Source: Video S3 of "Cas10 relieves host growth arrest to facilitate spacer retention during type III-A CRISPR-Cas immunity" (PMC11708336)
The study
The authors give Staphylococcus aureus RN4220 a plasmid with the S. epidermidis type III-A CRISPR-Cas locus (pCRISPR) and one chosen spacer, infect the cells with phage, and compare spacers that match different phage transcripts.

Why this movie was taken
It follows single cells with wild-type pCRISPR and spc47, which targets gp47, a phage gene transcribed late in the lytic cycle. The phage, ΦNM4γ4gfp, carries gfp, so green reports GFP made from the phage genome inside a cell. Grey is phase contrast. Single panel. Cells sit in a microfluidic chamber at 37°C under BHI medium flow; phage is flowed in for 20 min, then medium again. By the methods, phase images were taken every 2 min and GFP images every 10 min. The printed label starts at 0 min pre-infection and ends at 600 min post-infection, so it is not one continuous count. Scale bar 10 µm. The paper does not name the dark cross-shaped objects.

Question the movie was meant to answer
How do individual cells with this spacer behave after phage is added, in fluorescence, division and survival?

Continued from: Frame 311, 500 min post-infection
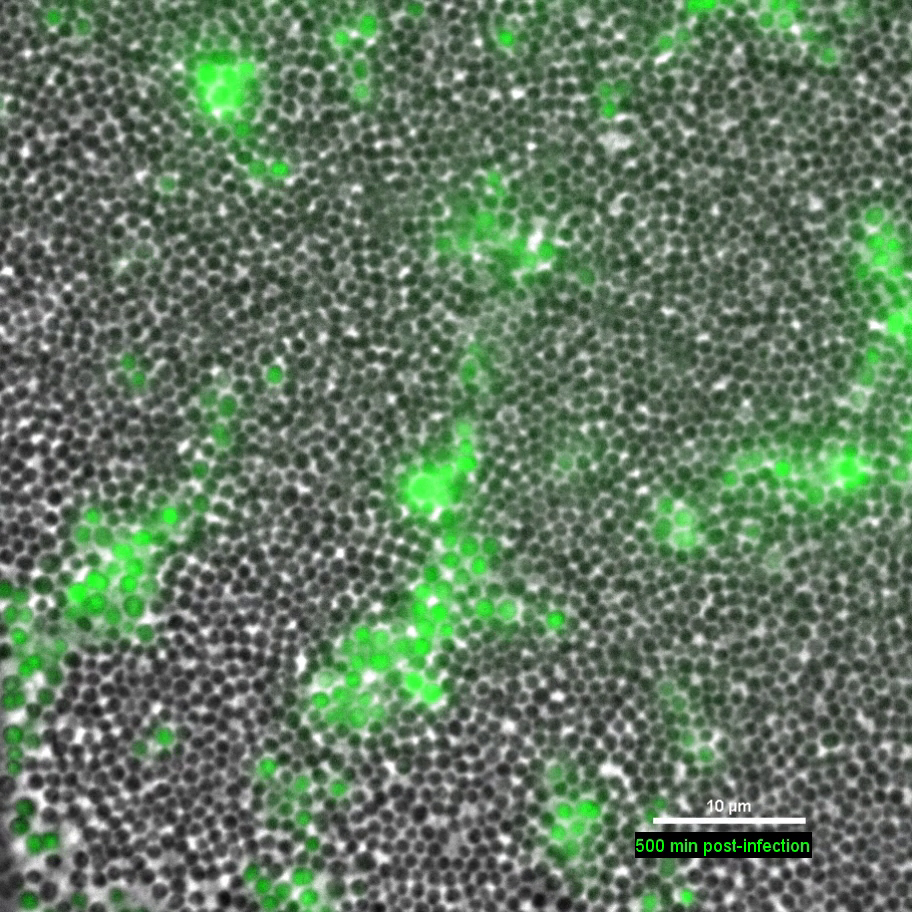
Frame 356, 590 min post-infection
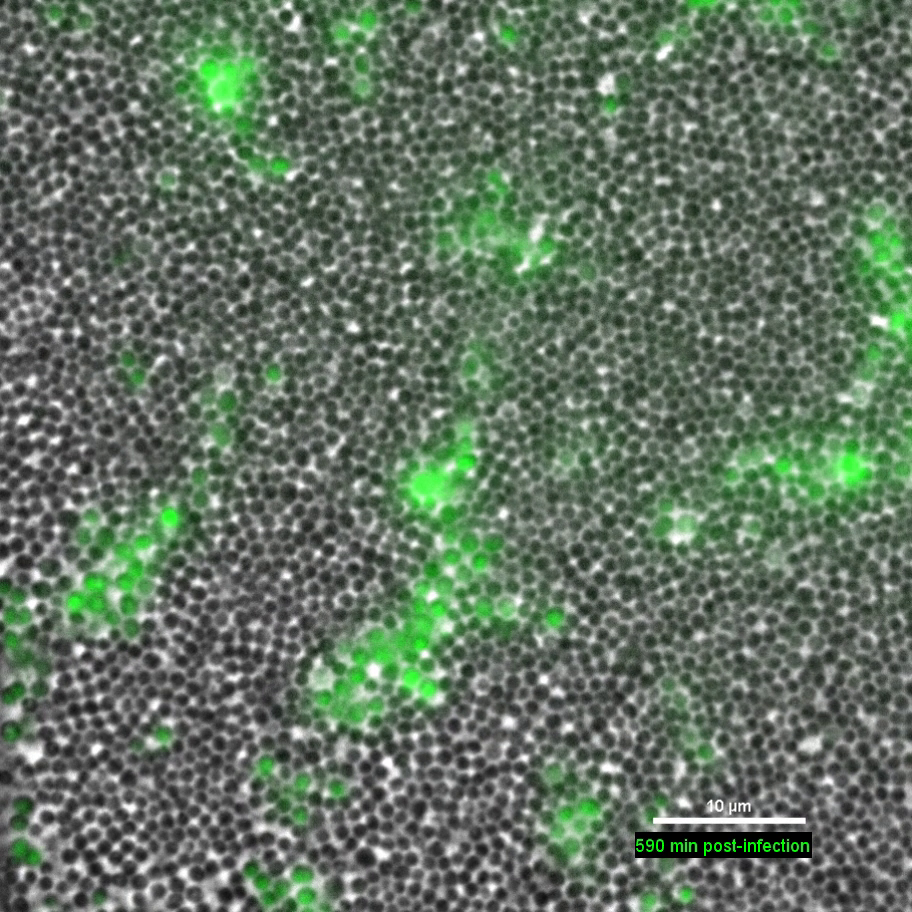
More long-stalled infected cells fail one by one, while the packed GFP-negative population barely rearranges. In the lower-central island, a round infected coccus at the left edge has turned pale by about 540 min and stays pale, another at the upper edge pales by 550 min, and a bright gap opens among their neighbours. A similar gap appears in the left island by 560 min and has partly closed by 590 min as nearby cells shift inward. Loss of phase density suggests leakage or lysis, though slight lifting or focus change could contribute to the gaps. These scattered losses hours after infection look more like slow death than a synchronous phage burst.

Most other infected cells keep their outlines and places without clear division, as their GFP fades further, so dilution still explains little. Around the failing cells, and around the large cell lost just before 500 min, no new GFP-positive neighbours appear. That now argues more strongly against productive phage spread, although crowded, slow-growing cells may be poor hosts and express little GFP.

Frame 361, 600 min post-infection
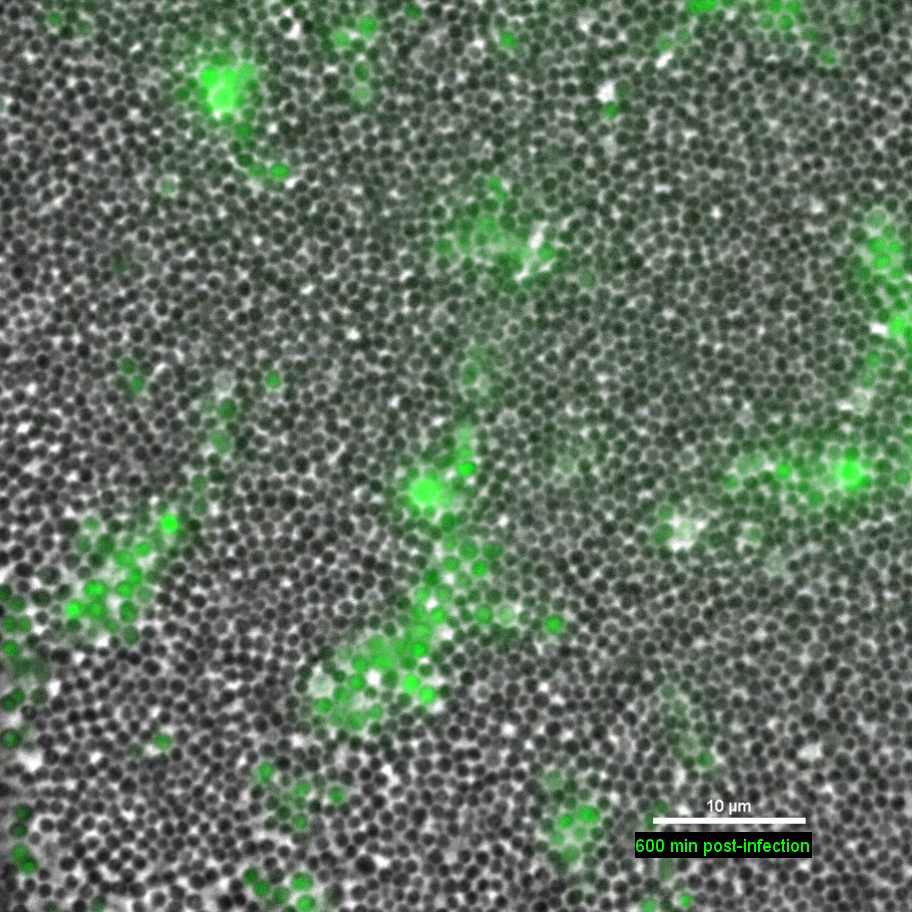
Both populations are essentially static over these last 10 min: the packed GFP-negative cocci keep their neighbours, and infected cells in the left and lower-central islands neither divide nor burst. The pale infected coccus and the bright gaps remain without enlarging, so slow death has not become a wave. The compact GFP-positive clump above the lower-central island looks narrower in the new GFP image, but the large pale cell inside it is still present, so fading or partial loss around it is more likely than rupture of the whole clump. No newly GFP-positive neighbours appear.

Ten hours after infection, then, most traceable infected cells with spc47 have ended in prolonged arrest, with occasional single-cell failures spread over hours and no clear recovery, while GFP-negative cells repopulated the chamber. This fits late-triggered Csm6 activity containing phage at the infected cell's expense, protecting the population. Without spacer-free or Csm6-deficient cells in this movie, that cause remains an inference here, and the GFP-negative cells could be uninfected or have cleared phage early.

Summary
Uninfected *S. aureus* divided about once an hour before phage, turning scattered cocci and pairs into microcolonies. After infection, phage genomes were expressing GFP in scattered cells by 20 min. In the next GFP image, at 40 min, GFP was strong in most cells, though microcolony interiors stayed darker. GFP is renewed only every 20 min in this movie, so faster changes are not resolved.

From other work, Cas10-Csm recognises the target transcript and makes cyclic oligoadenylates, which switch on Csm6 to degrade host and phage RNA. Because gp47 is transcribed late, spc47 probably acts only after the phage has replicated and expressed genes. This fits what followed: strongly GFP-positive cells stopped dividing, some swelled, and most stayed intact for hours. The free cluster near the bottom kept the same cells for over four hours. There was no synchronous burst, but single infected cells failed throughout: one lost its GFP between 100 and 120 min, others turned pale from about 140 min, and swollen cells collapsed near 200, 340 and 494 min.

Meanwhile GFP-negative cells multiplied, clearly by 130–218 min. They pushed arrested cells into islands and filled the chamber by about 410 min. GFP in arrested cells was already fading in free clusters by about 140–220 min and kept fading to 600 min.

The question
Mostly answered. Most cells that could be followed became GFP-positive, stopped dividing and stayed intact for hours, as the free clusters show at 40, 130 and 218 min. A minority leaked or ruptured, without newly GFP-positive neighbours around those losses that could be followed. No clear recovery was seen. The population survived through GFP-negative cells, as the 218, 318 and 600 min frames show.

The paper's other movies help with the cause. In Csm6-deficient cells with the same spacer (Video S6), nearly all cells become GFP-positive, many swell, and clusters break down into debris from about two hours on, with no regrowth filling the chamber. With Cas10's DNA-cutting HD site mutated (Video S9), stalled cells, fading GFP and regrowth resemble this movie. So containment and regrowth depend on Csm6 and not on Cas10 DNA cutting. With spc15 (Video S1) there is almost no GFP, and with spc36 (Video S2) GFP is much weaker and growth resumes, so strong GFP before arrest goes with the late target.

Three things stay open. GFP-negative cells may have escaped infection or cleared phage early, dim cells may include survivors diluting GFP, and intact outlines do not prove viability. Because phage takeover can stop division too, and Csm6-deficient cells also swell before lysing, the movies show Csm6 preventing mass lysis more directly than causing the arrest.

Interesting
1. GFP-negative survivors came largely from microcolony interiors. Outer cells may adsorb phage and shield them, so colony shape would aid immunity. In Video S6 the dark interiors are lost instead, so shielding probably works only if the outer cells do not release phage. Moderately sure of the pattern, unsure of the cause. Test: follow fluorescently labelled phage in dispersed and clustered cells, then re-challenge the survivors.

2. The four cells beside the bottom-left cross stayed undivided to 318 min although two never became bright. A third was bright until 100 min, then lost its GFP by 120 min. The dark pair may have been infected but stopped before GFP accumulated, or been dormant, so being GFP-negative does not always mean being healthy. The arrest is clear, the cause a guess. Test: track phage DNA and a Csm6-activity or RNA-decay reporter in single cells.

3. Some arrested cells grew into giants and then collapsed within minutes: a septate cell in the L-shaped group between 198 and 200 min, and a pale, swollen one at upper right between 338 and 340 min. Growth without division may have strained the wall, or late phage lysis proteins made before arrest may have weakened it. Sure of the collapses, unsure why. Test: add a dead-cell dye, measure phage released per collapsed cell, and repeat with a phage lacking its lysis genes.

